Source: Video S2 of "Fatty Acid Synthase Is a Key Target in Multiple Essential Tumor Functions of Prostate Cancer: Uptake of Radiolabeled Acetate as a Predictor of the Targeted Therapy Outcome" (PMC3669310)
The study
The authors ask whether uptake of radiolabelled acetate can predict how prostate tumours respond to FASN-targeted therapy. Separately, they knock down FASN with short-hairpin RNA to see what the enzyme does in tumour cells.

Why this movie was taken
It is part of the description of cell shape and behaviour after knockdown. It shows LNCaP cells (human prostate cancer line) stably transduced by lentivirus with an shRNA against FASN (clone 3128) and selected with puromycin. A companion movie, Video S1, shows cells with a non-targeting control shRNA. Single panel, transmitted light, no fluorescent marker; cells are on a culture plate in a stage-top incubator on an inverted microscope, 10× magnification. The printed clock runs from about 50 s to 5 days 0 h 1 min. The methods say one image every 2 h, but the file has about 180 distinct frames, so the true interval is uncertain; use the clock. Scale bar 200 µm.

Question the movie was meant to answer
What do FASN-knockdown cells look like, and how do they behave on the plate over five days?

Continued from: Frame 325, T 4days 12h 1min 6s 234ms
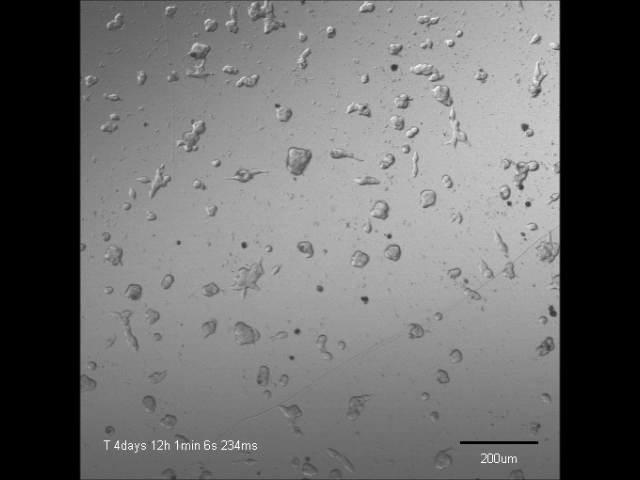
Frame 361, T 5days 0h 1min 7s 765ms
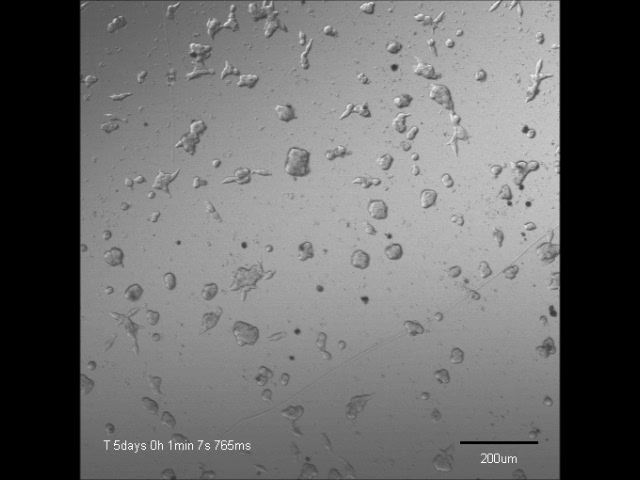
The knockdown culture ends in a steady turnover of spreading, contact, rounding and division, rather than in uniform arrest. At upper right, a many-armed chain reached the cluster above it by about 110 h and stayed joined to 120 h while that cluster flattened and smoothed, as expected of durable cadherin contacts. Near the upper edge, two groups closed their gap by about 118 h.

At the left edge, a spindle rounded up at 117 h, was two small spheres by 119 h and had stretched out again by 120 h, probably a division followed by quick respreading. Right of centre, the two cells born at 95–96 h, which had looked like one long spindle, came apart at 112–113 h and rounded up separately, so that pinching is not a new division. Another spindle drew up into three or four round lobes at 113 h and respread as a row, probably including a division. A long chain beside the central clump shortened into a compact group in about two hours, probably by actomyosin contraction.

Many spheres and small clusters remain rounded, and much plastic stays bare. In the companion control movie, cells have by now opened into a loose network of spindles with hardly any lasting spheres, so the persistent rounding goes with the FASN shRNA, though one movie of each cannot prove cause.

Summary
LNCaP cells spread when integrin adhesions anchor actin-driven protrusions, while cadherin contacts and cortical tension draw neighbours into compact groups. FASN supplies palmitate for membranes and protein palmitoylation, so its loss could affect both spreading and growth.

At 50 s nearly all knockdown cells were round singles, pairs or small clusters. Most were still round at 10 h, although several isolated cells had become doublets, probably by dividing. By 25 h a few had formed spindles and crawled; by 35–68 h these cells were leaving groups, joining others and withdrawing their processes. Late spreading recruited more round cells at 80–89 h. Probable divisions ran from 6 to 119 h, were most frequent at 90–97 h, and occurred both in cells that had stayed round and in spindles that rounded up first. By 120 h the culture held smooth compact islands, spiky groups, spindles, unchanged spheres and scattered dark, probably dead bodies. Groups enlarged by aggregation and division, but much plastic stayed bare.

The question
Knockdown cells stay round or in compact groups far longer than control cells, spread late and incompletely, and still divide. About 14 of 49 small round bodies present at 10 h are still round and in place at 120 h. In the control movie, cells are equally round at 10 h, but spindles appear by 18–25 h and only 1 of 17 such bodies is left by 44 h. At 120 h about half of the control bodies are at least twice as long as wide, against just over a quarter in the knockdown culture. Area covered by cells rises about 1.8-fold here and 3.7-fold in the control, although spreading, arriving cells and the control's sparser seeding also affect that figure.

The delay is probably one of spreading rather than of grip, because the knockdown spheres that stay round shift only a few micrometres in days. In other prostate cancer lines, FASN knockdown slows migration and proliferation, shrinks the spread area and lowers Cdc42, yet increases adhesion, and palmitate restores adhesion and spreading (PMC7190568). Whether that route acts in these LNCaP cells is untested here.

One movie of each culture cannot prove cause. FASN was not measured cell by cell, dark bodies also appear in the control, and without a nuclear marker some divisions remain uncertain.

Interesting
1. Compact islands and crawling spindles coexist for days, and single cells switch: some spindles round up, divide and respread within hours, and one round cell was a spindle two days earlier. Reversible switching is therefore seen, though uneven knockdown could add to it. Staining for FASN and E-cadherin after tracking, or imaging single-cell clones, would separate these.

2. Some round singles hold almost the same place for five days without spreading or dividing, while others spread only on day four or five. They may be quiescent, slowly recovering through serum lipid uptake, or dead but attached. I am confident of the persistence, not the state. A viability dye, EdU and palmitate rescue, with lipid-depleted serum as a comparison, would test this.

3. Some islands grow from within. One right of the field's centre began as a single cell, was a pair at 11 h and a many-lobed island by 111 h, with its outline about four times larger at 120 h and no visible recruitment. A multicell island nearby grew only about 15% from 25 to 120 h. Cohesive growth is thus possible but uneven, and flattening also enlarges outlines. Nuclear-labelled tracking and E-cadherin blocking would test whether contact supports it.

